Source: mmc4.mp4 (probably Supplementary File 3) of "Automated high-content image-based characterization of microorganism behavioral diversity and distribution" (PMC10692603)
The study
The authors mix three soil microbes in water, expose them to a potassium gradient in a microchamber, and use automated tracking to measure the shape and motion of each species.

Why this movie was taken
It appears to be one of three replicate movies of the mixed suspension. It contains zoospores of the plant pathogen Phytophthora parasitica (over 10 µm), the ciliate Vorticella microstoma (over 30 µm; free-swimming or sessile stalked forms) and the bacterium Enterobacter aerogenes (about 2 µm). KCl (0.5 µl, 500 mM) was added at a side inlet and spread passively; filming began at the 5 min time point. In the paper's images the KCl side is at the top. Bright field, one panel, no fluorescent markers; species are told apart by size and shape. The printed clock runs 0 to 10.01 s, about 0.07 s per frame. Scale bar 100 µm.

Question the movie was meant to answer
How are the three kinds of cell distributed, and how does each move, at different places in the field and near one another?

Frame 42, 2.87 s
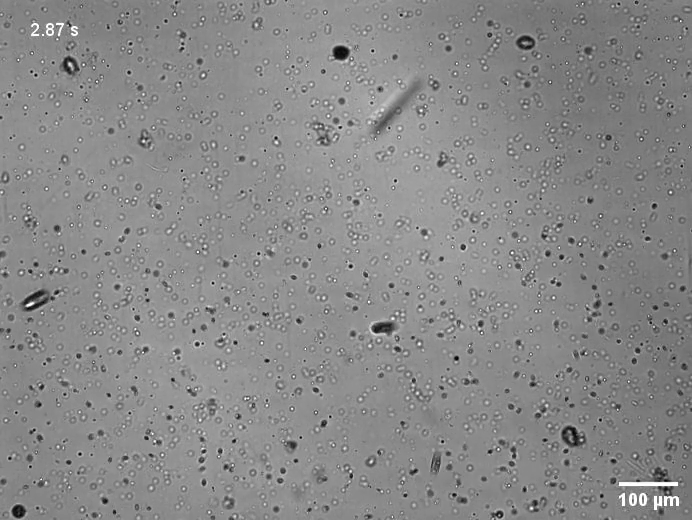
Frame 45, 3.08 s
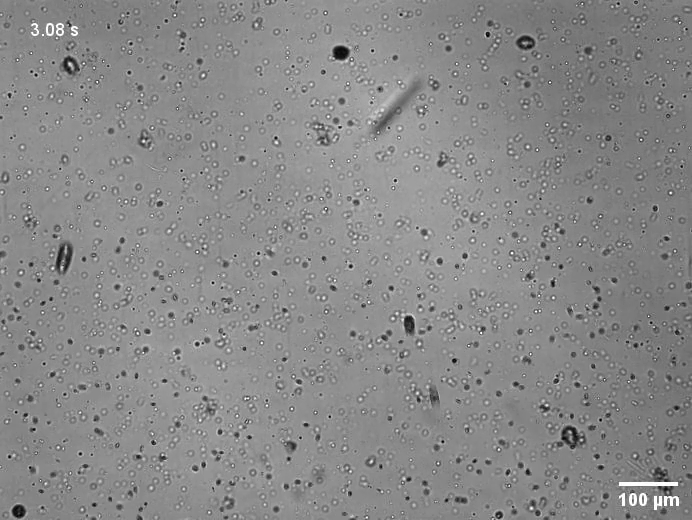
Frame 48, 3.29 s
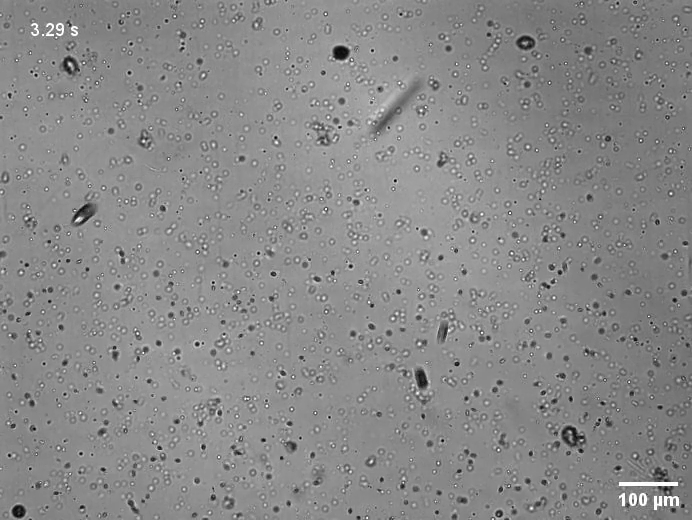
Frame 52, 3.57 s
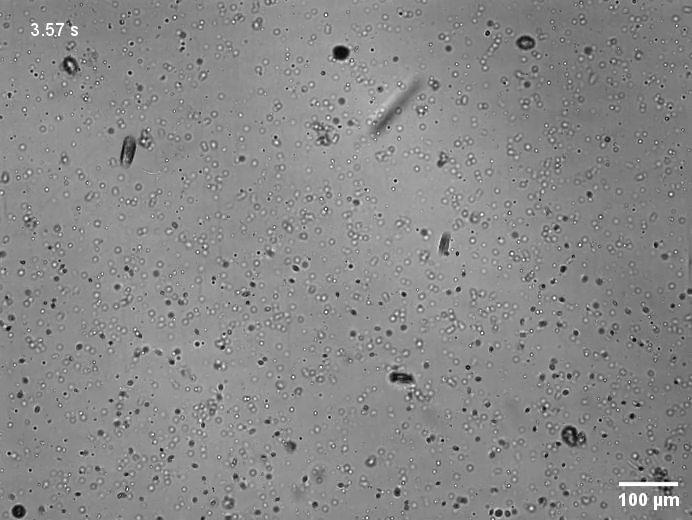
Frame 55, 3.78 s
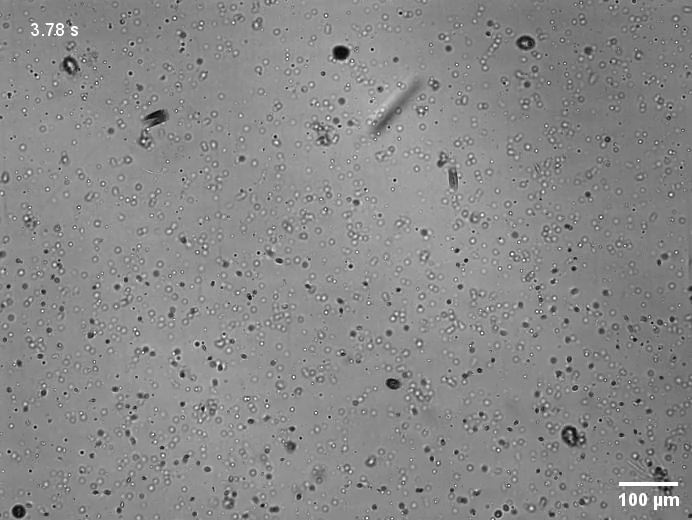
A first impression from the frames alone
Ciliates ignore the line that turns zoospores back. Seen: several telotrochs swim up the presumed gradient at about 500-540 µm/s through the zoospore edge without braking, and two leave by the KCl-side border. Stop-and-turns also occur mid-field and in the far corner. Inference: the two species read the same salt landscape differently, so potassium could separate a pathogen from a ciliate in space. Few ciliates were seen and the same cell may have returned, so the count of independent cells is small.

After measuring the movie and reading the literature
Swimming ciliates cross the line that stops zoospores
In three replicate movies, 12 of the 13 approaches by fast ciliates that could be followed to an outcome crossed the edge where most Phytophthora zoospores turn back, without slowing; the source paper already plots this and says the ciliates show no preference along the potassium gradient.

What cannot be tested comes first: potassium and depth were not measured, and there is no ciliate movie without KCl or without the other species. Whatever follows describes cells at a zoospore edge, not cells at a known dose.

Phytophthora zoospores leave a nearly empty band on the KCl side, with a sharp edge in each of three replicates. Ciliates approaching that edge from the zoospore side crossed it in 12 of 13 resolved approaches, with one more lost by the tracker; the single scored turn-back is a cell that then crossed. Zoospores under the same rule crossed in 5 of 46 resolved approaches, with 61 more unresolved. Counting softer crossings too, there were 26, equally up and down, and median speed after the edge was 1.01 and 1.00 times that before. A few individuals dipped briefly at the edge. In the main movie only two of four up-crossers swam at the quoted 500-540 µm/s; the others were near 330-420. Those two left through the KCl-side border.

The depth explanation is weakened but open. Zoospores in every focus class stop near the same line, and crossing ciliates look at least as sharp as the zoospores, but large dark bodies look sharp anyway.

Complete indifference to potassium is more than the data show. One cell turned twice close to the KCl border and swam back; two ciliates in another movie turned back when approaching from the empty side. Turns were nominally commoner on the empty side, 6 in 19 s against 4 in 35 s, which is not significant and shrinks when missed turns are added. A response at higher potassium therefore remains possible. That the salt could sort the two species in space is a suggestion, untested here.

The source paper already holds the result. It states that protozoan trajectories were uniformly distributed without significant spatial preference in relation to the KCl gradient, plots them through the zoospore-free band in Fig. 1g beside Fig. 1f and in the graphical abstract, and repeats in the Discussion that Vorticella pervades the community independently of potassium. Figs 2-4 and the supplement add no edge-referenced analysis. What remains mine is counting approaches and pairing speeds. Paramecium leaves a potassium ferricyanide strip, so indifference should not be extended to ciliates in general. Telotrochs alone, with and without KCl, filmed for minutes nearer the inlet with depth recorded, would settle it.

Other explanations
1. Ciliates cross in a layer the salt has not reached (about 12%). For: chamber 400 µm deep; a few main-movie crossers are faint or thin (f51, f140). Against: zoospores of all focus classes stop near the same line; crossing ciliates have edge sharpness 30-54, at or above the zoospore medians of 24-36. Ciliates are larger and darker, so sharpness is not a depth measure and the rival stays open.
2. Ciliates respond at a higher level nearer the inlet, or by a modest rise in turn rate (about 35%, compatible with the main reading). For: one cell turns twice near the KCl border and goes back; turns per second nominally higher on the poor side. Against: p=0.18-0.38, seven ciliates in three movies were tracked out through the top border.
3. Speed: a 500 µm/s cell overshoots before responding (about 5%). Against: several main-movie cells go 300-450 µm past the edge without a lasting drop in speed.
4. The edge is a remnant of earlier encystment, not a live boundary (about 10%). Against: 41 zoospore turn-backs scored at it within the movies, though 61 approaches were unresolved and zoospores also turn spontaneously.
5. Some thin fast bodies are not Vorticella (the f42-64, f112-139, f117-144 tracks); two of these three cross, so 24 of 26 crossings would remain.

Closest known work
Nearest: PMC10692603 (source, opened): the same result from the same movies; left as new are only the edge-referenced counts and speeds, a refinement.
PMC7409359 (same group, opened at passages): a K+ gradient on P. parasitica zoospores gives negative chemotaxis and bioconvection; no ciliate in the passages read.
PMC3073933 (opened at passages): Paramecium leaves a potassium ferricyanide strip in a microfluidic device; different ciliate and salt.
PMC6189993 (opened at passages): Vorticella review; telotroch swims with aboral cilia; no potassium passage found.
PMC7718214 (opened; only reference entries matched): lists the 2019 potassium-guidance paper, which I could not open.
PMC13731103, PMC11554144, PMC11146437: search abstracts only.

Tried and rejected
A small-object tracker mixed ciliates with zoospores and was kept only for zoospore tracks. A line-shaped filter found nothing even for visible ciliates, so that null was discarded; a larger blur with motion prediction recovered tracks matching those seen by eye. The automatic edge failed at the left of the main movie (y=43 at x=50) and was set to 234 there by hand; the scored turn-back at f45 lies in that region. Image correlation for drift read near zero because of fixed objects and says nothing about flow. The tracker loses slow pirouetting ciliates, so turns are undercounted, notably in the zoospore-rich zone. The other1 edge at right is irregular, so crossings there (f4, f10, f138) are soft; f4 and f10 lack a full approach by the stricter rule of a check. No separate Vorticella-potassium study turned up in the searches, which cover openly licensed titles and abstracts only.

